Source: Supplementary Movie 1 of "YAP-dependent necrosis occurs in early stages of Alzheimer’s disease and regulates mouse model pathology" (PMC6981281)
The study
The authors study neuronal death in Alzheimer's disease using mouse models, patient samples and neurons derived from human induced pluripotent stem cells (iPSCs), some genome-edited to carry the APP KM670/671NL mutation. Part of the work follows the endoplasmic reticulum (ER) in living cells.

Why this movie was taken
It is the normal, unedited control of a set of three; Movies 2 and 3 show heterozygous and homozygous APP-mutant neurons made from the same parent iPSC line. No treatment is listed for this movie. Red is ER-Tracker, a live dye that stains the ER. The grey background appears to be a transmitted-light image; the legend does not mention it. Single panel. The methods for live imaging of these neurons give a ×60 Olympus FV10i-W microscope, 37 °C, 5% CO2 and one image every 30 min for 48 h; whether this 29-frame clip keeps that interval, or covers only part of the recording, is not stated. No clock or scale bar is visible in the first and last frames.

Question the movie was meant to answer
How do the ER and the overall shape of normal neurons behave over time, as a baseline for comparison with the APP-mutant neurons?

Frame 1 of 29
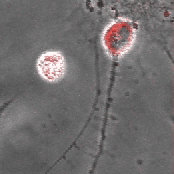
An iPSC-derived human neuron is resting on the dish with its ER packed into the cell body and a long neurite running from one pole. In neurons generally, the ER is one continuous membrane network: sheets around the nucleus make and fold membrane and secreted proteins, including APP, while thin tubules extend into the neurites and help store and release calcium. ER-Tracker here fills a thick crescent of cytoplasm beside a poorly stained, off-centre area that is probably the nucleus. The neurite shows almost no signal, as expected if its ER is too sparse to detect at this setting. The soma is smooth-edged and tapers into an unbroken neurite, so this cell looks intact. A thinner neurite with short side projections runs alongside, its cell body not identifiable.

The neuron is not alone. A flat, granular sheet, probably the edge of a large spread cell, borders the pole opposite the neurite. On the other side lies a round, strongly refractile cell with patchy ER-Tracker and no visible process. It may be loosely attached, rounding up or already dying, though its brightness could mask part of the ER signal.

This unedited line carries no introduced APP mutation, so the movie tests whether a normal neuron keeps its ER compact and its shape stable over time. ER swelling or loss of the soma's outline would count against that; one frame cannot yet tell.

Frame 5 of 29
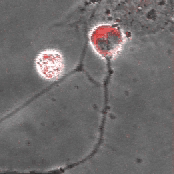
The neuron keeps its ER compact and its soma intact while the neurites around it are pulled into a new layout. The soma shifts slightly and becomes more teardrop-shaped, and its ER-Tracker cap moves from one flank toward the pole opposite the neurite, probably because the cell turned or its organelles rearranged. I see no sustained swelling. The poorly stained area now looks two-lobed, so calling all of it nucleus was too simple; one lobe may be another ER-poor region.

The thin neighbouring neurite develops a sharp kink at its branch point, which travels step by step toward the soma, with a side branch reaching toward the main neurite. A second process arrives from beyond the round cell and comes to lie along it. Straight segments meeting at a moving vertex suggest tension and perhaps neurite-neurite adhesion ("zippering", known in other cultured axons). The main neurite's far part also sweeps sideways, unbroken.

The round cell hardly changes, so it is not visibly breaking down.

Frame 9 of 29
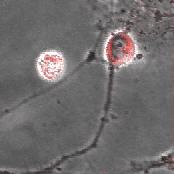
The neuron is rearranging its interior while its outline holds. The dense ER mass moves steadily from the pole opposite the neurite to one flank, then spreads until ER-Tracker nearly encircles the ER-poor region. The neurite base stays at its pole and a particle on the soma surface shifts less than the ER, so internal rotation now looks likelier than the whole cell turning. Nuclei rotate this way in other cells, driven by microtubule motors. The two ER-poor lobes have become one oval with a dark spot, possibly nucleus and nucleolus, though a focus change could contribute. The soma narrows briefly, then recovers without lasting swelling.

The soma also creeps toward its neurite, and a small varicosity near the neurite base comes to meet it and is lost from view. Beside it, the neighbour's side branch shortens and its contact climbs to the soma base, while the branch point thickens and, after a pause, moves closer. That fits a branch under tension. A new process enters from outside the field; the round cell stays unchanged.

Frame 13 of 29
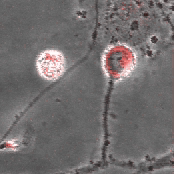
The neuron is being towed by its own neurite. A thick process that was entering from outside the field meets the neurite's bend, and the neurite straightens between soma and junction. As the junction shifts away, the soma follows mostly after the midpoint of the interval, keeping the stretch between them nearly the same length. That suggests a taut neurite moving the cell body, though active soma migration could contribute.

The neighbour's side branch stays bridged to the soma at first, then lets go. Its branch point springs back, thins into a swelling along the neurite, and the kink relaxes into a curve. This recoil strengthens the tension idea.

The soma elongates, then rounds up, while its ER goes from a near-complete ring to a broad mass on the flank away from the neighbour, without lasting swelling. The surface particle I used as a landmark has separated from the soma, so the evidence for internal rotation is weaker than I said.

A small ER-Tracker-positive structure, perhaps a migrating cell's tip, appears beside the thin neurite; the round cell is unchanged.

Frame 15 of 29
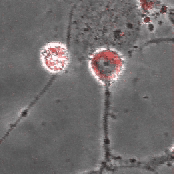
The large granular cell that has bordered the soma's far pole from the start is now moving across, and it is probably sweeping the thin neurite against the round cell. Its leading margin advances in both steps with the neurite lying along it, its other side begins to clear, and the bend in the neurite opens out. Neurite tension may contribute to that straightening. By the end the neurite passes under, or sticks to, the round cell, which dips and then rises. It is therefore no longer stationary, which fits loose attachment.

The neuron's soma shifts the same way, mostly in the first step, then settles in line with its neurite. At the junction, the incoming process splits into a beaded strand and a thin one; the beaded contact climbs toward the soma, then drops part-way back, suggesting reversible unzipping.

The dense ER moves from the flank back to the pole opposite the neurite, with a thinner rim around a probable nucleus and nucleolus. This reversible shift, without swelling, looks like normal remodelling. The small ER-Tracker-positive tip has gone by the first step.

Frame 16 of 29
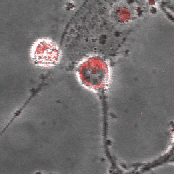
The large granular cell is migrating through as a whole and is probably shoving its neighbours aside. Its margin advances along the thin neurite while its opposite side draws in. A compact, rounded ER-Tracker-positive body, less than half as wide as the neuron's soma and ringed by a granule-free rim, comes further into view over it. This could be the granular cell's organelle centre, but its small size and round outline fit a separate small cell or fragment lying on it at least as well. The granular cell's identity is unclear; a glial or progenitor-like cell is possible.

The neuron's soma moves away from this cell, and shifts sideways more than its neurite base does, so the neurite now leaves off-centre. That fits a push better than towing alone. The round cell also moves away, and the thin neurite bends more sharply beside it, with new thickenings on its far side that could be bunched membrane or cargo.

The neuron's junction slides further from the soma, and the neurite now runs in a smooth curve into the incoming process, as closely zippered fibres can. A freely suspended, tight fibre would run straight, so this stretch is probably slack or held to the substrate.

The ER stays densest opposite the neurite, with a tongue extending over the probable nucleus. Several dark spots replace the single one, so calling it the nucleolus is less secure. The soma neither swells nor loses its outline.

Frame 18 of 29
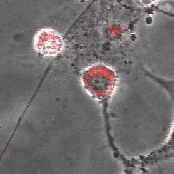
The neuron's soma is being drawn toward its neurite junction, probably because the free neurite shortens as the incoming process zippers along it. The junction first climbs toward the soma; then soma and neurite swelling advance together. Soma-to-swelling distance barely changes while swelling-to-junction distance shrinks, though a swelling that moves itself would weaken this reading. The granular cell, and the ER-Tracker-positive body lying over it, advance the same way, so pushing may contribute.

The thin neurite loses most of its thickenings first and then straightens, consistent with slack or bunched membrane being pulled out, or with cargo moving away. Its upper stretch swings over the granular cell and its lower stretch swings toward the neuron, while the round cell climbs beside it with little net sideways movement. The neurite therefore straightens without the round cell leaving it, which favours tension along the neurite over pushing alone.

The soma tapers, then broadens again. Its ER tongue withdraws, leaving a dense cap opposite the neurite and a rim around one probable nucleus. A fine beaded strand at its shoulder may be a retraction fibre. This control neuron thus remodels its ER under mechanical load without visible lasting swelling.

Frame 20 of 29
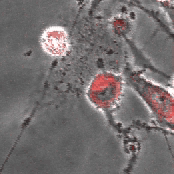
The neuron's free neurite is shortening fast while a neighbour moves in beside it. Its junction first shifts toward this arriving cell, kinking the neurite, then climbs until only a short, straighter stretch remains. The soma advances much less, so zippering or neurite shortening fits better than towing alone. The newcomer, spindle-shaped, with reticular ER around a probable nucleus and nucleolus, is probably a migrating neuron or progenitor and may be what pulls the junction. A beaded strand spans the gap briefly and is lost. A rounded swelling with an ER-Tracker-positive core appears just beyond the junction, perhaps a varicosity carried up the bundle.

The granular cell spreads along the thin neurite, where thickenings reappear and a bend re-forms. The ER-Tracker-positive body over it ends rounded and rimmed, apparently joined to a thick process, which favours a separate cell over an organelle centre.

The soma rounds up, and its ER cap tilts toward the flank away from the newcomer, narrowing the ER-poor region. In the second step the area covered by ER-Tracker grows by about a fifth while the soma's refractile rim thins; the round cell's rim does not. The neuron is therefore probably flattening against what lies beneath it, with ER uncovered at its edge, rather than ballooning: no clear bulge forms and the outline holds.

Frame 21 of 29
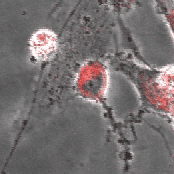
The neuron's soma is now being displaced away from its neurite junction, and the neurite draws out straight between them, so the rapid shortening I described does not continue. The soma shifts the same way as the round cell and the upper thin neurite, whose lower stretch barely moves. The granular cell lies among all three, so it probably carries or pushes them as it spreads; the soma may also be recoiling as the sideways pull on its neurite eases.

The junction loses its kink. The incoming process becomes angular and appears to split into strands framing small gaps, as a partly unzipped contact under shifting tension would. The swelling beyond it becomes compact and loses its ER-Tracker core, perhaps through refocusing.

The newcomer broadens and reaches toward the granular cell, while the separate ER-rich mass retreats along its process.

The soma lengthens slightly, its dense ER stays on one flank, and the ER-poor region reopens around a single dark spot, again suggesting nucleus and nucleolus. The ER shows no visible swelling despite this displacement.

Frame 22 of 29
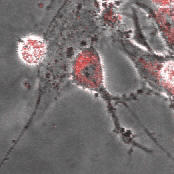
The neuron's neurite is now being drawn in after the soma, probably because its far end has let go. The swelling advances further than the soma does, and the stretch beyond it, which ran straight out of the field, now bends aside and seems to end bluntly near a short spur. Detachment and recoil, or active retraction, would fit; a distal part too thin to see is also possible.

The incoming process's junction climbs almost to the soma base, so the shortening that I said had stopped has resumed. Its strands now part close to the soma, consistent with renewed zippering.

The soma and round cell move in different directions, which weakens the idea that the granular cell carries them together. The thin neurite bows beside that cell, suggesting lost tension or a sideways push. The separate ER-rich mass returns, while the newcomer draws back.

The soma's dense ER stays on the flank facing the granular cell and ER-Tracker spreads around a smaller ER-poor region, without clear swelling. Neurite remodelling therefore occurs in this control without visible soma breakdown.

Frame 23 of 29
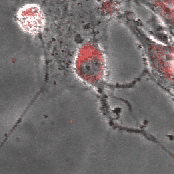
The neuron's neurite appears to have regained a distal partner instead of continuing to retract. Its loose end has swung toward the thin process beside it, and the two now form one strand leaving the field, while that process's upper part curls and fades as if slack. Adhesion and zippering between them would fit. My reading of detachment therefore holds at most briefly. The swelling climbs toward the soma and now sits as a dark lump beside the neurite, so it may be separating membrane or attached debris.

The granular cell's lower margin draws back. The round cell moves much further than the soma in the same direction, and the thin neurite now runs straight to its base and bends sharply near the withdrawn margin. The round cell may therefore be attached to that neurite, or even its soma, though the neurite could pass beneath.

The neuron's dense ER returns to the pole opposite the neurite, around a clearer probable nucleus and nucleolus. The soma rounds slightly without visible swelling, so its ER stays compact despite neurite rearrangement.

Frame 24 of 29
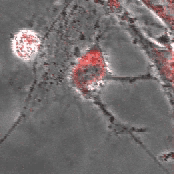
The neuron's soma is being stretched between its attachments. The incoming process, slack and curved before, is now a straight strand from the soma's flank to the newcomer's border, and the soma has gone from oval to angular, with a pointed ER-filled pole leading toward a dark strand. Contraction or movement of the partner cells would tighten these links. The soma's refractile rim has thinned further, to about half its extent in the early frames, while the round cell's is unchanged, so the neuron is probably flatter as well as stretched.

Beyond the soma, the neurite straightens and its distal strand takes a more direct path, leaving a short blunt spur where the bundle used to bend, as a partly unzipped contact would. The dark lump no longer stands apart beside it; it may have come away as debris or merged with the bead now on the neurite.

The granular cell spreads again, and the thin neurite lies farther out along its margin. The round cell swings back, and a strand now continues past it, so my suggestion that it was this neurite's soma looks unlikely.

The neuron's dense ER stays opposite the neurite, with a rim around a more mottled ER-poor region. A refractile patch near the neurite base could be surface folding. ER-Tracker covers more area than before, as expected of a stretched, flatter cell, but forms no localised bulge.

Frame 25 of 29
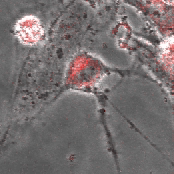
The neuron's neurites are unzipping and being re-tensioned as neighbouring cells spread. The bent bundle has resolved into two straight strands, one thick and beaded, one thin, which part close to the soma base and leave the field separately. Separation of adhered neurites under a changed pull fits best; rapid regrowth of the thick strand is possible. The taut link to the newcomer has also become angular and forked, as if partly released.

The granular cell now spreads past the thin neurite, which shows only faintly across it. Its concave lower margin meets the soma and continues toward the neurite base, like a contractile edge pinned at adhesions, so the soma may rest on this cell. The round cell is displaced again. An ER-Tracker-positive ring appears near the newcomer, perhaps a small rounded cell or fragment.

The soma loses its pointed pole and becomes dome-shaped. Its dense ER shifts to the flank facing the granular cell, still compact around the ER-poor region, with no clear swelling.

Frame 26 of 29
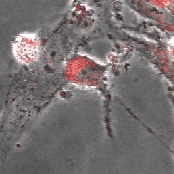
The neuron's thick process is probably retracting. In the previous frame it ran out of the field; now it ends bluntly well inside, while its base stays near the soma and the thin strand beside it remains extended. Loss of distal adhesion followed by recoil or active withdrawal would fit, although a tip too thin to see is possible. This gives more weight to growth and retraction of the strand itself than my unzipping-only reading did.

The forked link to the newcomer is no longer visible, and the soma now stretches into a tapered pole on that side, where the ER-Tracker-positive ring has become a loose cluster of fragments. These could be debris or bits of a small cell. The round cell swings back toward the granular cell's lower part, and a granular, ER-Tracker-positive mass appears at that cell's far end, perhaps its cell centre or another cell.

The neuron's dense ER stays on the same flank and looks more continuous, without swelling. Losing distal process length therefore does not coincide with visible ER or soma breakdown.

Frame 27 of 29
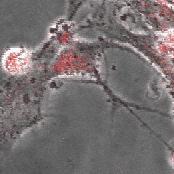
The neuron's soma is being pulled sideways with the granular cell, while its neurites gather into one taut bundle. The soma and the small ER-Tracker-positive particle below it shift by a similar amount in the same direction as the granular cell's margins draw in, which suggests they are attached to that contracting cell. The round cell moves on a different path, so it is coupled more loosely. The soma becomes angular with a straight lower edge, as expected under tension.

The thick process has shrunk to a faint spur beside a darker bundle that leaves the soma base and forks into two strands. It probably continued retracting or zippered onto the thin strand; the new fork could be its displaced distal part or an incoming neurite.

The loose fragments near the tapered pole are gone. A vesicle-rich body with an ER-Tracker-positive core now lies against the soma's upper side. It is probably the granular, ER-Tracker-positive mass seen last time at the granular cell's far end, drawn in toward the soma as that cell contracts, so it may be the granular cell's own centre or a small cell riding on it.

The neuron's ER-Tracker signal looks weaker and spreads over more of the soma, obscuring the nucleus; remodelling or refocusing could explain this. I see no swelling.

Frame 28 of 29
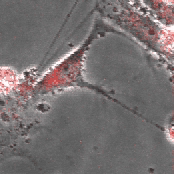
The neuron's soma is being stretched into a spindle between opposing attachments, with no sign of breaking. The soma, round cell and nearby particle all shift toward the granular cell, the soma least, so that cell probably pulls on them while other links hold the soma back. The round cell moves almost with the particle, so calling it loosely coupled no longer fits this interval.

The flat sheet beyond the soma has largely cleared, leaving smooth concave edges and a tapered strand from the soma to a junction beside the newcomer. Retraction of that sheet into a tense bridge fits, though the neuron may have extended a process there. Two thin, straight strands behind it could be retraction fibres or neurites.

The forked neurite is now one taut strand reaching a rounded ER-Tracker-positive cell, consistent with re-zippering or loss of a branch.

The ER is again densest at the pole facing the granular cell, and a probable nucleus reappears beside it, so last interval's weaker, spread signal was transient. The ER follows the soma's new shape without clear swelling.

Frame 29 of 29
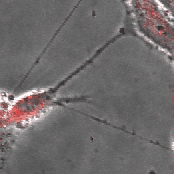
The neuron's soma has been pulled toward the granular cell, drawing its far-side connections out into long, thin strands without visible breakage. The broad tapered pole is now a straight, beaded strand, roughly three times as long, ending in a small knob beside the newcomer, which moves slightly the other way. The link toward the rounded cell also lengthens and thins. The soma therefore yields to the pull that I said other links were resisting. Chick sensory neurites towed with a needle can elongate at tens of micrometres per hour (PMC4515553), so being drawn out need not mean damage; whether new membrane is added here is unknown. A short, blunt spur at the soma base may be an unzipped or retracting branch. The round cell has largely left the field.

The soma stays a smooth, elongated oval, about twice as long as wide, with dense ER along the side facing the granular cell and a rim around a probable nucleus. Its ER meets signal from whatever lies against it at the field edge, so its area cannot be judged here. In this one control neuron, the ER repeatedly repositioned and deformed with the cell through the clip, and the soma flattened and stretched, without a visible ER bulge or loss of the soma's outline. That is the baseline for the mutants.

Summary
The neuron makes and folds membrane and secreted proteins in its somatic ER, while its neurites adhere to and pull on neighbouring cells. Times are frame numbers; at the stated 30-min interval the clip would span about 14 h, but that is unconfirmed. In frame 1 the ER lies on one flank, with one long neurite opposite and a large granular cell already bordering the far pole. By frame 15 the soma has followed its straightened neurite to a junction with an incoming process, and the ER caps the opposite pole around a probable nucleus. In frames 13–21 the granular cell moves across beside the soma, a spindle-shaped newcomer arrives, and the free neurite shortens, probably by zippering. From frame 20 the soma loses much of its refractile rim and its ER covers roughly a quarter more area on average (frames 20–26 against 1–19), probably by flattening. Frames 22–27 show partners exchanged, strands separating (frame 25) and a thick process apparently retracting. By frame 29 the elongated soma lies against the granular cell, trailing long strands and a blunt spur. The ER moves and deforms throughout.

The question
The movie answers this partly. In this neuron, ER-Tracker stays as dense perinuclear ER that shifts between pole and flank (frames 1, 15, 21, 25), without a visible ER bulge. The soma changes shape from rounded to flatter, dome-shaped and elongated but keeps its outline; the neurites, by contrast, rearrange extensively. The baseline is therefore a mobile, intact cell, not a still one, so displacement, neurite loss or a modestly wider ER footprint alone should not count as degeneration in the mutants. In the companion homozygous clip, a rounded cell carries a clear, smooth bulge with its ER pushed to one side, and this neuron shows nothing like it.

Limits are one clearly followed neuron, no ER volume or death marker, uncertain focus and timing, and neurite ER below detection. Without depth, flattening cannot be fully separated from a small volume increase. Frame 29 is weakest, because the soma's ER nears the field edge and may overlap its neighbour's. One cell per clip allows no quantitative comparison with the mutants.

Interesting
1. Neurite junctions climb, split and straighten (frames 15–25), which could mean that zippering sets network layout through a balance of adhesion and tension. In cultured olfactory axons, adhesion favours zippering and tension favours unzippering (PMC5478281). I am moderately sure the same applies here. Laser-cutting one branch, or blocking adhesion molecules such as NCAM, should shift the junctions.

2. The soma ends against the granular cell while strands extend behind it (frames 25–29). That cell may tow the neuron by contraction; active neuronal migration is an alternative. Confidence is moderate for mechanical coupling, low for the mechanism. Identify the cell with glial and progenitor markers, then use traction microscopy and compare myosin II inhibition in each cell type.

3. The dense ER changes side repeatedly, often facing the granular cell late in the clip. It may follow nuclear rotation, the centrosome or external load. I am fairly sure of the repositioning, unsure of the cause. Faster three-dimensional imaging with nuclear and centrosome labels, plus dynein inhibition or controlled pulling, would separate these possibilities from refocusing.

